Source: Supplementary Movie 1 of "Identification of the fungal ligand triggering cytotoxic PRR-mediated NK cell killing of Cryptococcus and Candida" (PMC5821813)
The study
NK cells can kill the fungi Cryptococcus neoformans and Candida albicans, using cytotoxic granules that contain perforin. The authors test how a human NK cell line, YT, responds to β-1,3-glucan, a sugar polymer of the fungal cell wall, using polystyrene beads coated with it in place of whole fungi.

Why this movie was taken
It is the glucan-bead condition of a live-imaging set; other movies use unconjugated or mannan-coated beads. The paper describes the cells as YT cells transfected with MAP4-GFP, but no separate green signal is obvious in the two frames seen. Granules are loaded with Lysotracker Red, shown in orange over a grey transmitted-light image. One cell and the small round bead touching it are shown in one cropped square on a black background. The legend gives about 2 h of recording, 5 s time lapse, played at 20 frames/s (1 s of video = 1 min 40 s). No clock is printed. Scale bar 30 µm.

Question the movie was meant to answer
Where are the labelled granules in a cell touching a glucan-coated bead, and does their arrangement change over time?

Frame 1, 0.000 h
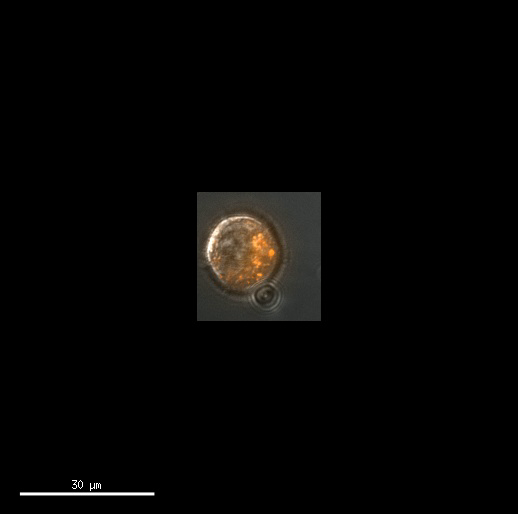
A YT natural killer cell is touching a bead that offers it a single fungal cue, β-1,3-glucan. NK cells store perforin in acidic secretory lysosomes. In NK cells generally, activating receptors (NKp30 has been reported as the one for this glucan) trigger dynein to draw these granules along microtubules to the microtubule-organizing centre (MTOC). The MTOC then turns toward the target, so that perforin is released only into the contact. The experiment asks whether glucan alone can drive that reorganization, without a living fungus. Lysotracker reports acidic compartments, so it marks lytic granules but also other lysosomes and late endosomes, and it does not show perforin release.

At this moment the cell is in contact but its granules are not focused on the bead. The cell is rounded, about 16 µm across, and the bead sits against its edge without an obvious cup of membrane around it. The granules are already asymmetric: the densest cluster and one large, bright body lie along the flank next to the contact, and smaller granules are scattered through the cytoplasm nearer the bead. The poorly labelled region opposite is probably the nucleus, which would crowd granules to one side even without a signal. How long the bead has been attached is unknown, so this may be a resting arrangement or early convergence.

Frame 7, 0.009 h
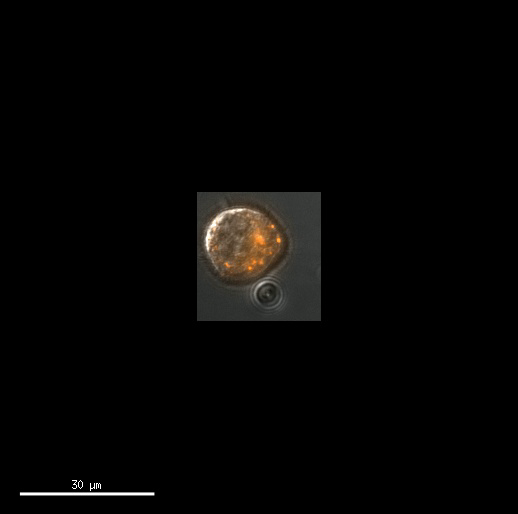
The NK cell is reshaping its cortex and shifting its body, probably by actomyosin contraction, without yet directing its granules at the glucan. Over about half a minute the bead barely moves while the cell's nearest edge draws back by 1–2 µm and flattens, and the adjacent flank bulges into a blunt corner. Contact has therefore narrowed, and a gap may have opened; a thin membrane tether would be hard to see here. This looks more like exploratory motility than a spreading synapse.

Inside, the separate granules of the flank cluster now appear as one compact, hazier patch beside the presumed nucleus, with a few distinct granules left at the flank edge and in the bead-side cytoplasm. Dynein gathering granules at the MTOC could do this within seconds, but a change of focal plane could also merge them. The patch is still about 12 µm from the bead, so any convergence has not become polarization toward it.

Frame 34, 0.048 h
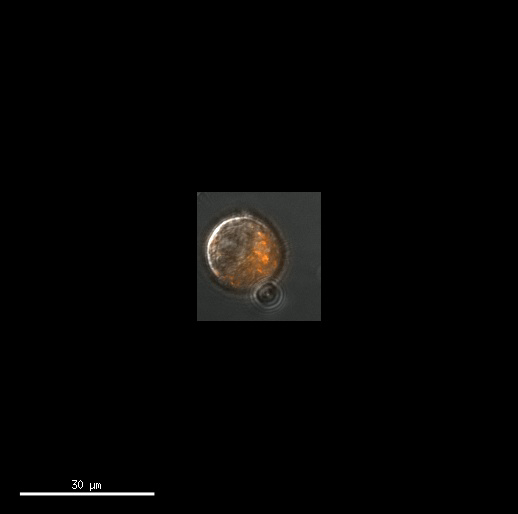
The NK cell first lets go of the glucan bead and then regains close contact, but its granules do not polarize toward it. The flank corner sharpens into a blunt protrusion for roughly the first minute, carrying bright granules in its tip. Meanwhile the edge nearest the bead retreats further, and a gap of about 2–3 µm stays open for about a minute. The protrusion points sideways, so the cortical push, probably actomyosin-driven, is not aimed at the glucan. The cell then rounds up, and in the last minute its body moves about 2.5 µm toward the bead, which stays put, until its edge overlaps the bead's outline. An unseen tether, adhesion or random motility could all produce this return, and no clear membrane cup is visible.

The granules keep rearranging from frame to frame and now form a loose band beside the presumed nucleus, with few distinct ones at the contact. The brightest group lies about 8 µm from the bead centre, but much of the band's approach is explained by the whole cell moving. The compact patch I noted earlier soon broke up into separate granules, so it was transient or a focus effect rather than stable convergence at the MTOC.

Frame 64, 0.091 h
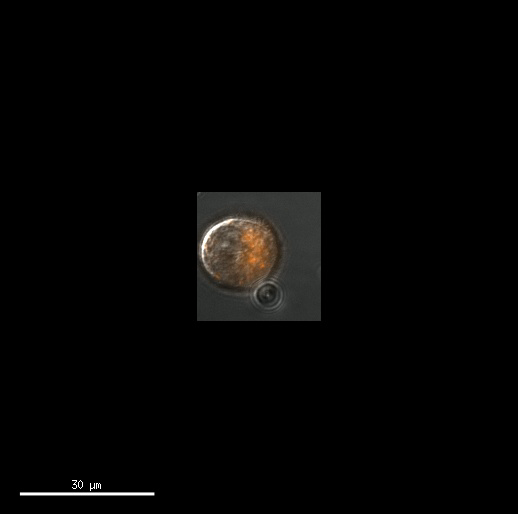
The NK cell keeps hold of the glucan bead for another 2.6 minutes, but its granules are still not delivered to the contact. The cell first leans toward the bead, then slides back sideways by about 1 µm while the bead stays almost still. Its edge next to the bead ends up flatter, with no cup of membrane around it. This fits a small adhesion on a cell whose actomyosin cortex keeps shifting, not a synapse that is spreading, though weak adhesion and simple touching look alike here.

The acidic granules remain a band beside the presumed nucleus. Individual bright ones appear and fade within tens of seconds, as expected if motors carry them back and forth along microtubules and through the focal plane. The band now lies slightly deeper in the cell and looks more diffuse, and its main clusters are still about 9–13 µm from the bead's centre. The scattered granules nearer the contact have not accumulated, so neither convergence nor polarization is established.

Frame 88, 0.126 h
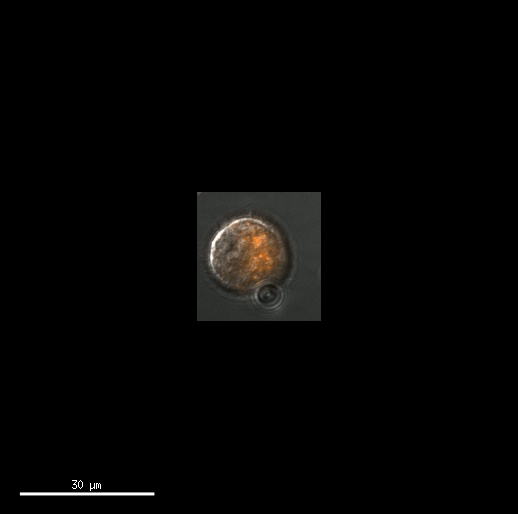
The NK cell renews its hold on the glucan bead by moving its whole body, and the granules are carried along with it. Over about 2 minutes the body drifts steadily by roughly 2 µm while the bead stays put. The flattened edge next to the bead rounds out again and overlaps the bead's outline. This is the second such return, so the cell appears to rock around a persistent contact, probably through cortical actomyosin activity plus adhesion. Overlap in projection could also mean the cell lies above or below part of the bead, and no membrane cup is evident.

The granule band keeps its place relative to the cell body and the presumed nucleus, so most of its approach is passive. Its brightest clusters are still about 9–12 µm from the bead's centre. One small granule now lies about 5 µm away, but another bright granule along the bead-side edge appeared and dimmed within about a minute. Single granules near the contact are therefore consistent with ongoing traffic or focus changes, and do not yet show polarization.

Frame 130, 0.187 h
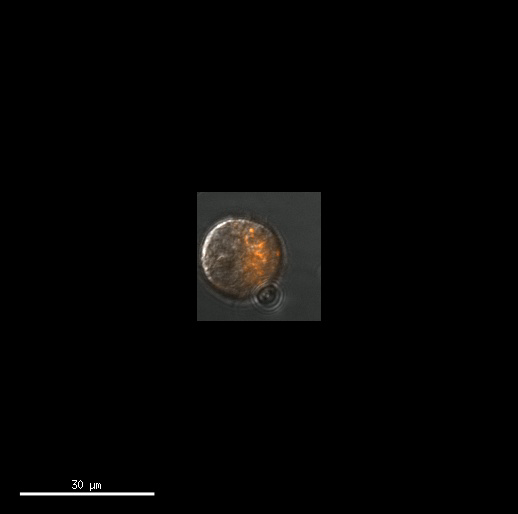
The NK cell gathers its granules briefly, then spreads them again, while it keeps its contact with the glucan bead. About two minutes in, the separate granules draw into a compact, hazy patch in the flank cytoplasm beside the presumed nucleus. Roughly a minute later the patch has reopened into distinct granules. Short-lived dynein-driven gathering at the MTOC could do this, with kinesin pulling the granules back out, but a focus change remains possible. The granules now form curved chains and short streaks, perhaps lined up on microtubules or blurred by movement. One bright granule lies at the far end of the band, about 15 µm from the bead's centre, and another at the flank edge.

The body slides sideways by about 1.5 µm around an almost stationary bead, so the bead now sits nearer the granule-rich side. About 15 seconds before the end one bright granule lies at the contact side, about 4 µm from the bead's centre. It is no longer distinct at the end, although fainter signal reaches the contact. Single granules can therefore reach the bead, but the bright ones in the band remain about 9 µm or more away. The cell has not clearly polarized after about 11 minutes of recording.

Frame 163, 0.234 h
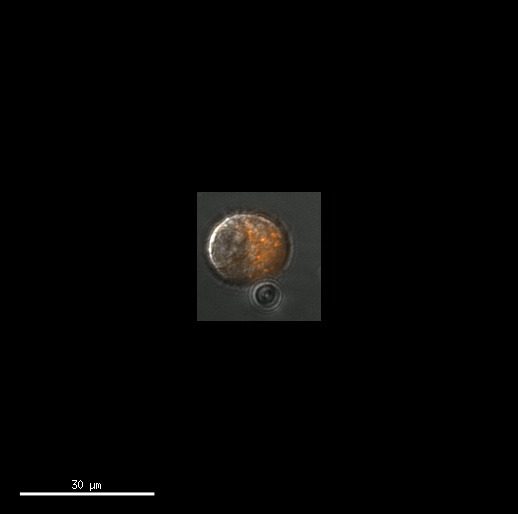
The NK cell is loosening its grip on the glucan bead rather than building a synapse. Over about 2.8 minutes its bead-side edge withdraws by roughly 3 µm, mostly in the second half, and the cell shortens along the axis toward the bead. In the last minute the body also slides about 2 µm sideways. Cortical contraction probably drives this. The bead stays put, and its outline now lies just outside the cell, so contact is at most narrow. A thin tether or contact out of focus remains possible.

The granules gather briefly about a minute in, then disperse as many small spots across the flank cytoplasm, the opposite of stable convergence at the MTOC. A couple sit near the bead-side edge, about 5.5 µm from the bead's centre, but most of the bright ones remain 8–13 µm away. A smooth, rounded boundary now shows in the granule-poor half, strengthening its identification as the nucleus. Its appearance also suggests a shifted focal plane, which could exaggerate the dispersal.

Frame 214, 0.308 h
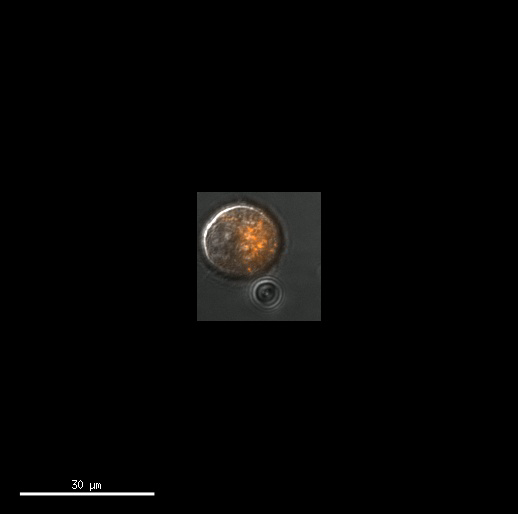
The NK cell first renews its hold on the glucan bead, then lets go, and its granules pull together without polarizing to the contact. My earlier reading of a loosening grip was premature: for about three minutes the cell leans toward the bead, tapering on that side until its edge overlaps the bead's outline. In roughly the last 90 seconds it rounds up and withdraws, leaving about 1–2 µm between cell and an almost stationary bead. Release of weak adhesion under cortical tension would explain this, though a thin or out-of-focus tether may persist.

While the cell leans in, a bright granule cluster appears in the flank cytoplasm about 8 µm from the bead's centre, but it does not persist there. The granules now form a brighter, tighter patch beside the presumed nucleus, about 12 µm away, with one small granule near the bead-side edge. Dynein-driven gathering at the MTOC is possible, but earlier patches soon dispersed and focus may contribute, so whether this one lasts is the test.

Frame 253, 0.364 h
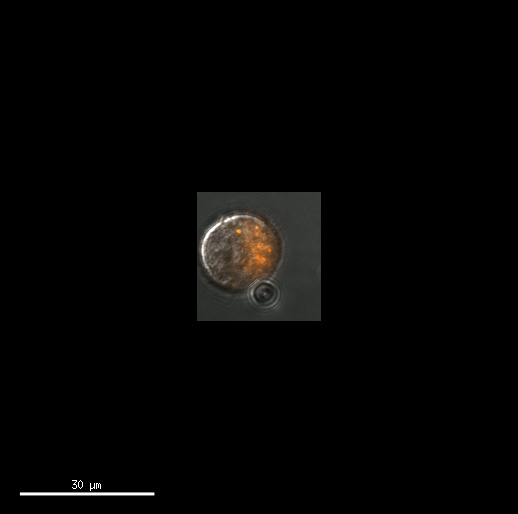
The NK cell recovers its hold on the glucan bead, so the release I described was brief, but its granules still do not polarize. A gap remains for about the first minute. The body then moves toward the bead and, after a pause with one flank flattened, rounds up and advances again, about 2.5 µm in total. Its edge now overlaps the bead's outline. A retained tether pulling the cell back, or random cortical motility, could do this.

The granule patch fails the persistence test: it loosens, opens into distinct granules, regathers and reopens. The main clusters are now about 8 µm from the bead's centre instead of 12, but they have shifted only slightly within the cell, toward the flank, so body movement explains most of the approach. One bright granule lies on the far side, about 15 µm away. The small granule at the bead-side edge stayed for over a minute and then vanished; defocus, transport or fusion could explain that, and Lysotracker cannot show perforin release.

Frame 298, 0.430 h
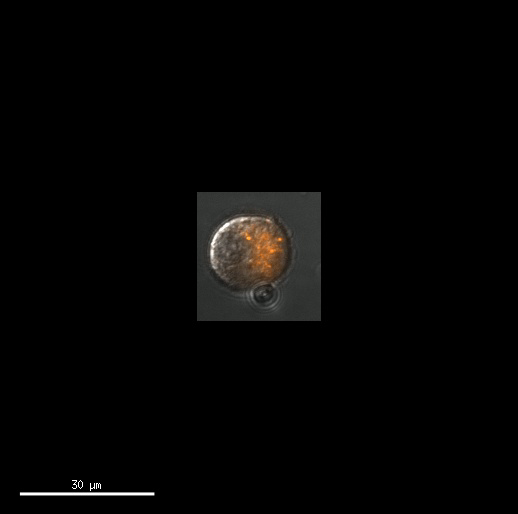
The NK cell holds the glucan bead for almost all of these 4 minutes, and a granule briefly reaches the contact, but the granule population does not follow it. The body shifts sideways by about 2 µm, mostly in the first and last minute, while the bead stays put. The cell's edge now overlaps the bead more deeply, which could mean firmer adhesion or the cell sliding above or below it; no membrane cup is evident. Small protrusions appear on the flank away from the bead, so cortical activity is not focused on the contact.

The granules cluster, tighten and spread again within about a minute each. About 40 s before the end, one bright granule lies at the cell edge about 4.5 µm from the bead's centre and is gone within half a minute. It is much like an earlier single visit, so isolated arrivals recur without building up. Microtubule transport could bring granules there; retreat, defocus or fusion could remove them. The band's nearest part is now about 6 µm away, partly through body movement, but bright granules remain 10–13 µm away, so polarization is not established.

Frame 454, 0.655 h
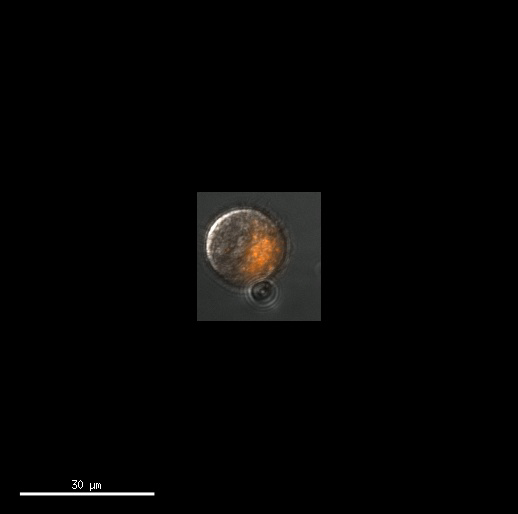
The NK cell's granules now gather more tightly and begin to swing toward the bead side of the cell, the first change that body movement alone does not explain. Over 13.5 minutes the scattered band contracts, and the bright granules on its far side disappear. The granule field turns from about 77° to about 45° off the line joining cell and bead, and its centre moves roughly 2 µm toward the contact relative to the cell body. Dynein-driven convergence with slow MTOC repositioning would fit, although body rotation could also carry the cluster. The gathering is not continuous: a compact cluster forms around the midpoint, opens for some minutes into two groups with a few granules along the bead-side edge, then closes again. The final haze suggests defocus, so its compactness is uncertain.

The patch's centre is still about 8–9 µm from the bead's centre, though weaker signal reaches near the contact: this is early polarization at most. The cell withdraws twice, by about 1 and then 2.5 µm, and returns each time without forming a visible cup. Granules turn toward the bead through both, so the turning does not depend on steadily growing contact. Fine projections on its far edge, probably filopodia or microvilli, show that surface activity is not confined to the contact.

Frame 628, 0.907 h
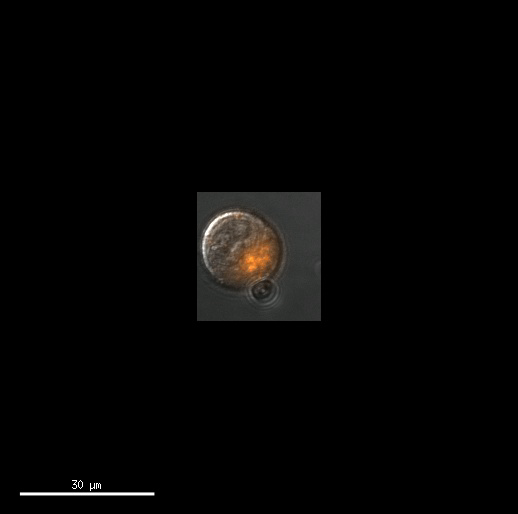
The NK cell keeps turning its granules toward the glucan while its body gains no ground, so their approach happens inside the cell. Over about 15 minutes the cluster loosens into separate granules, stretches into a band along the flank, then tightens between the presumed nucleus and the contact side. The granule field turns from about 45° to about 20° off the cell-bead line. Its centre shifts about 1.5 µm toward the contact within the cell and ends about 7 µm from the bead's centre, with the brightest part about 6.5 µm away. About 10 minutes in, the near end of the band comes within roughly 4.5 µm.

Contact itself wavers. The cell first overlaps the bead deeply, with faint labelled specks at the bead's rim for less than a minute. It then draws back by about 2 µm, re-engages, draws back again by about 1.5 µm and returns to almost the same distance as at the start. Dynein gathering granules at a slowly turning MTOC would fit the progress made through these swings, but rotation of the whole cell with its nucleus would look similar, and the MTOC is not visible. No membrane cup has formed, so this is a partial response.

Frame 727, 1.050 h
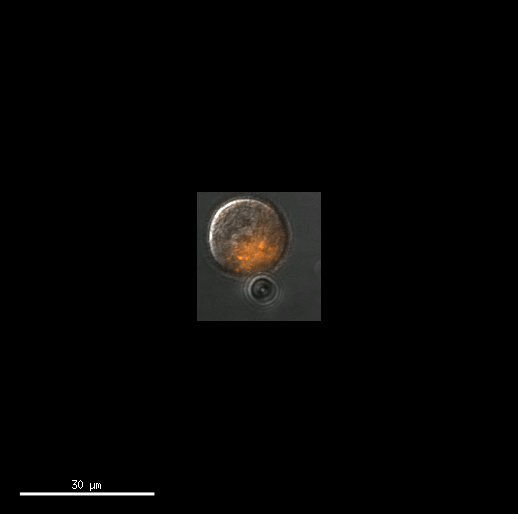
The NK cell completes the turn that brings its granule-rich side to face the glucan bead, but it loosens its contact at the same time, so this is not synapse formation. Over about 8.6 minutes the granule field moves from about 20° off the cell-bead axis to within about 7° of it, with the presumed nuclear region opposite. Nucleus and granules keep similar relative positions, so rolling of the whole cell would explain this at least as well as a turning MTOC.

The granules are aligned, not focused. About three minutes in, some bright ones lie within roughly 4.5 µm of the bead's centre. They later spread into separate spots, and by the end the nearest bright ones are about 7 µm away, which argues against stable convergence.

The cell draws back from the bead within the first minute, re-engages for about five minutes, then withdraws its body by about 1.3 µm from the stationary bead in the last 90 seconds or so, probably through cortical contraction against weak adhesion. Contact is now narrow or lost, though earlier gaps closed again within minutes.

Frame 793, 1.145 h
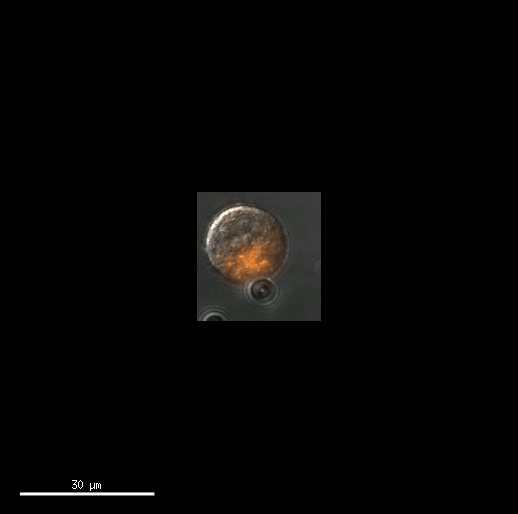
The NK cell re-engages the glucan bead with its granule-rich side still facing it, so the loosening I described was again temporary. Over the first three minutes or so the body returns by about 1.5 µm until its edge overlaps the near rim of the bead. It then backs off by almost 1 µm and advances slightly again in the last minute, ending about 1 µm closer than it began. Weak adhesion plus cortical actomyosin movement would do this, and no membrane cup is clear.

For most of the interval the granules stay gathered between the presumed nucleus and the contact, within about 10° of the cell-bead line, so the alignment has lasted longer than the earlier, one-minute gatherings. The centre of the granule field moves from about 8.5 to 7 µm from the bead's centre, and nearly half of that happens within the cell. Tight focusing is still missing: in the last minute granules spread sideways along the bead side, one reaching the far flank. Rolling of the cell or limited MTOC turning remain equally plausible.

What is probably a second bead drifts in without touching the cell. The first bead's stillness therefore suggests that it is held, by the cell or the substrate.

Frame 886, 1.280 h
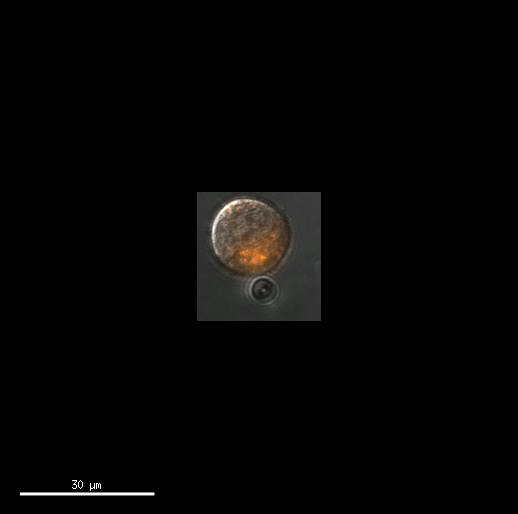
The NK cell keeps its granules on the bead-facing side and ends with them more tightly gathered, while its hold on the glucan remains unsteady. Over about 8 minutes the body draws back slightly, re-engages about five minutes in, then withdraws again. It ends about 1.2 µm farther away, its edge at most touching the bead's outline, with no membrane cup.

The granules spread into separate spots and small clusters before contracting into a compact patch, leaving a few along one flank. Throughout, they stay within about 10° of the line between cell and bead. Within the cell the patch drifts back from the contact side by about 1 µm and then recovers, so it makes no net advance. Its distance from the bead's centre, about 7 µm at the start and 7.5 µm at the end, mainly follows the body. Dynein-driven gathering near a bead-facing MTOC would fit the tightening, but cell rolling or the slightly changed focus could also contribute. This is sustained alignment, not docking at the contact.

The probable second bead drifts past and leaves, so unbound beads move freely here; the first is evidently held, though perhaps by the substrate.

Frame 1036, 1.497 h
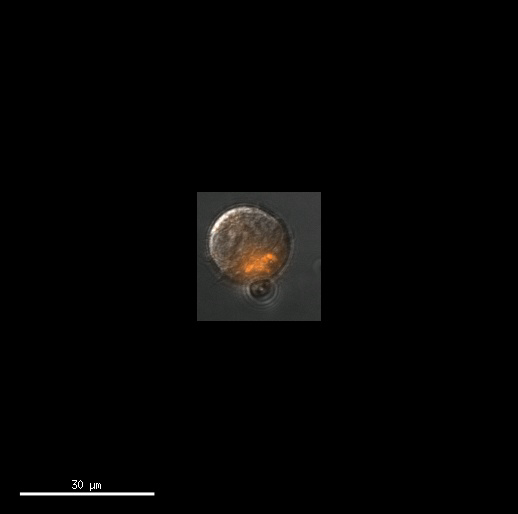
The NK cell loses the glucan bead for several minutes, then makes one of its deepest engagements so far, with its granule-rich side still leading. The cell draws back by about another 1 µm and a gap of roughly 2 µm stays open for about five minutes. Even so, the granules remain within about 15° of the bead's direction, so alignment does not need continuous visible contact. The body then advances by about 3 µm over the last 8 minutes, with one brief backward step, until its edge overlaps the bead's upper part. The bead barely moves, so the cell does the travelling, probably through actin-driven spreading, an unseen tether or renewed adhesion. An early membrane cup is possible, but the cell sliding over or under the bead would look the same.

A small labelled granule appears at the bead-facing edge during the gap and stays there for about five minutes. It rides in as the cell returns, to about 3.5 µm from the bead's centre, essentially the bead's rim, then disappears. Fusion, retreat or defocus could explain that. The main granules are sparse and dim during the gap, perhaps partly through focus, then regroup into a bright, elongated cluster. Its centre moves from about 9 µm away in the gap to 6 µm, entirely with the body. Dynein-driven gathering with a partly turned MTOC fits, but stable docking is not established.

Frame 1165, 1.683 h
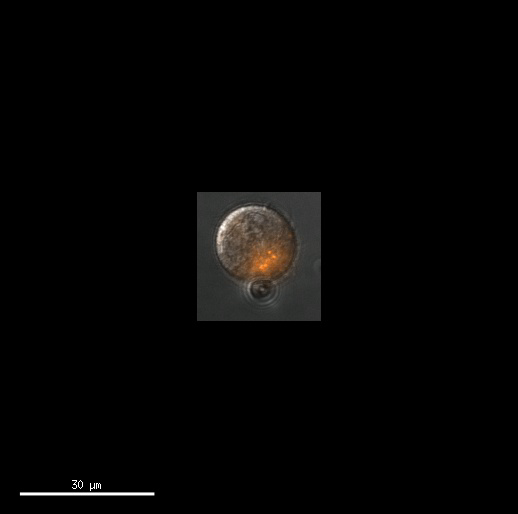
The NK cell keeps hold of the glucan bead for about 11 minutes without building a lasting synapse on its deep engagement. Overlap with the bead deepens slightly at times but ends where it began, and the cell edge stays rounded, so the early membrane cup I considered is not supported. The body instead slides about 1.7 µm sideways around an almost stationary bead, probably through cortical actomyosin activity on a small adhesion. Fine projections on the far edge again place surface activity away from the contact.

The granules loosen and spread along the bead-side cytoplasm, with a few labelled spots at the far flank. They then contract, about two minutes before the end, into a small patch about 5.5 µm from the bead's centre and about 20° off its line. This soon reopens into two groups centred about 6 µm away. In the last minute and a half small labelled spots flicker near the bead's rim, about 3.5 µm from its centre, without staying. Repeated gathering on the same side fits dynein traffic around a partly turned MTOC, though cell rolling remains possible. Overall Lysotracker signal hardly changes, so the shifting number of bright granules is no evidence of secretion; defocus could explain it. Alignment persists; stable docking does not follow.

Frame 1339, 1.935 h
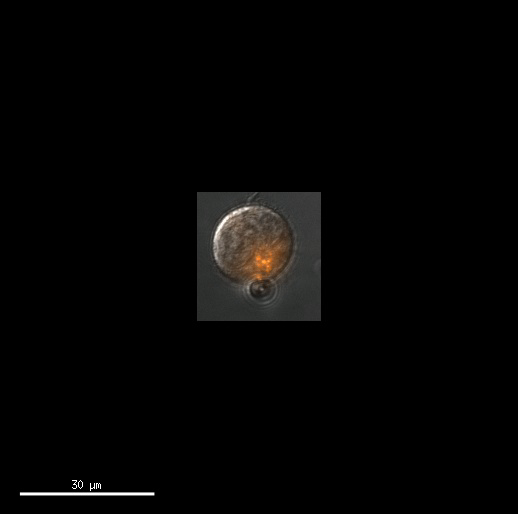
The NK cell ends this interval with its closest distinct labelled signal yet at the glucan contact, but most of its granules remain behind it. For about five minutes the cluster stays near the contact, with a few spots along the bead-side edge about 4 µm from the bead's centre. The cell's edge then withdraws by almost 2 µm, narrowing or breaking contact for several minutes. The body advances again by about 1.3 µm, mainly in the last 2.5 minutes, until its edge overlaps the bead.

The granules dim and blur during withdrawal, probably partly through focus, then appear as distinct spots, with the main cluster about 6 µm from the bead's centre. Over roughly the last two minutes a small group separates toward the bead, from just over 4 µm to about 3 µm from its centre, essentially at the bead surface. It outlasts and outshines most earlier single granules at the rim. Microtubule delivery from a bead-facing MTOC would fit, helped by the body's own advance. Faint streaks radiating from the cluster could be organelles aligned on microtubules, though this is a guess.

Because earlier granules at the bead's rim soon vanished and overlap may be projection, this is possible docking, not evidence of perforin release. Sustained alignment is the firmer result.

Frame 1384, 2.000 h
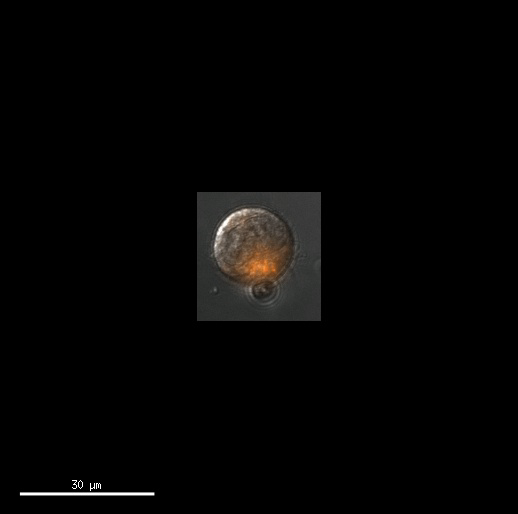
The NK cell ends the recording with its main granule cluster held closer to the glucan contact, but the possible docking I described did not last. Within about a minute the small group at the bead surface is gone, after some two to three minutes in all, while the main cluster advances from about 6 to 5 µm from the bead's centre. It then stays near there for over three minutes. Cell and bead shift together by only about 0.5 µm and the cell gains about 0.3 µm on the bead, so much of this advance happens within the cell. Dynein gathering granules around a bead-facing MTOC would fit, although a slight focus change or cell rolling could contribute.

The cluster later broadens sideways into a granular band, so it is facing the contact without tightening onto it. No membrane cup forms.

Over two hours, granules that began along one flank, some 60–80° away from the bead's direction, came to lie within about 10° of it through a slow, wavering process. This supports partial polarization; attributing it to glucan depends on the control beads, and perforin release remains untested here.

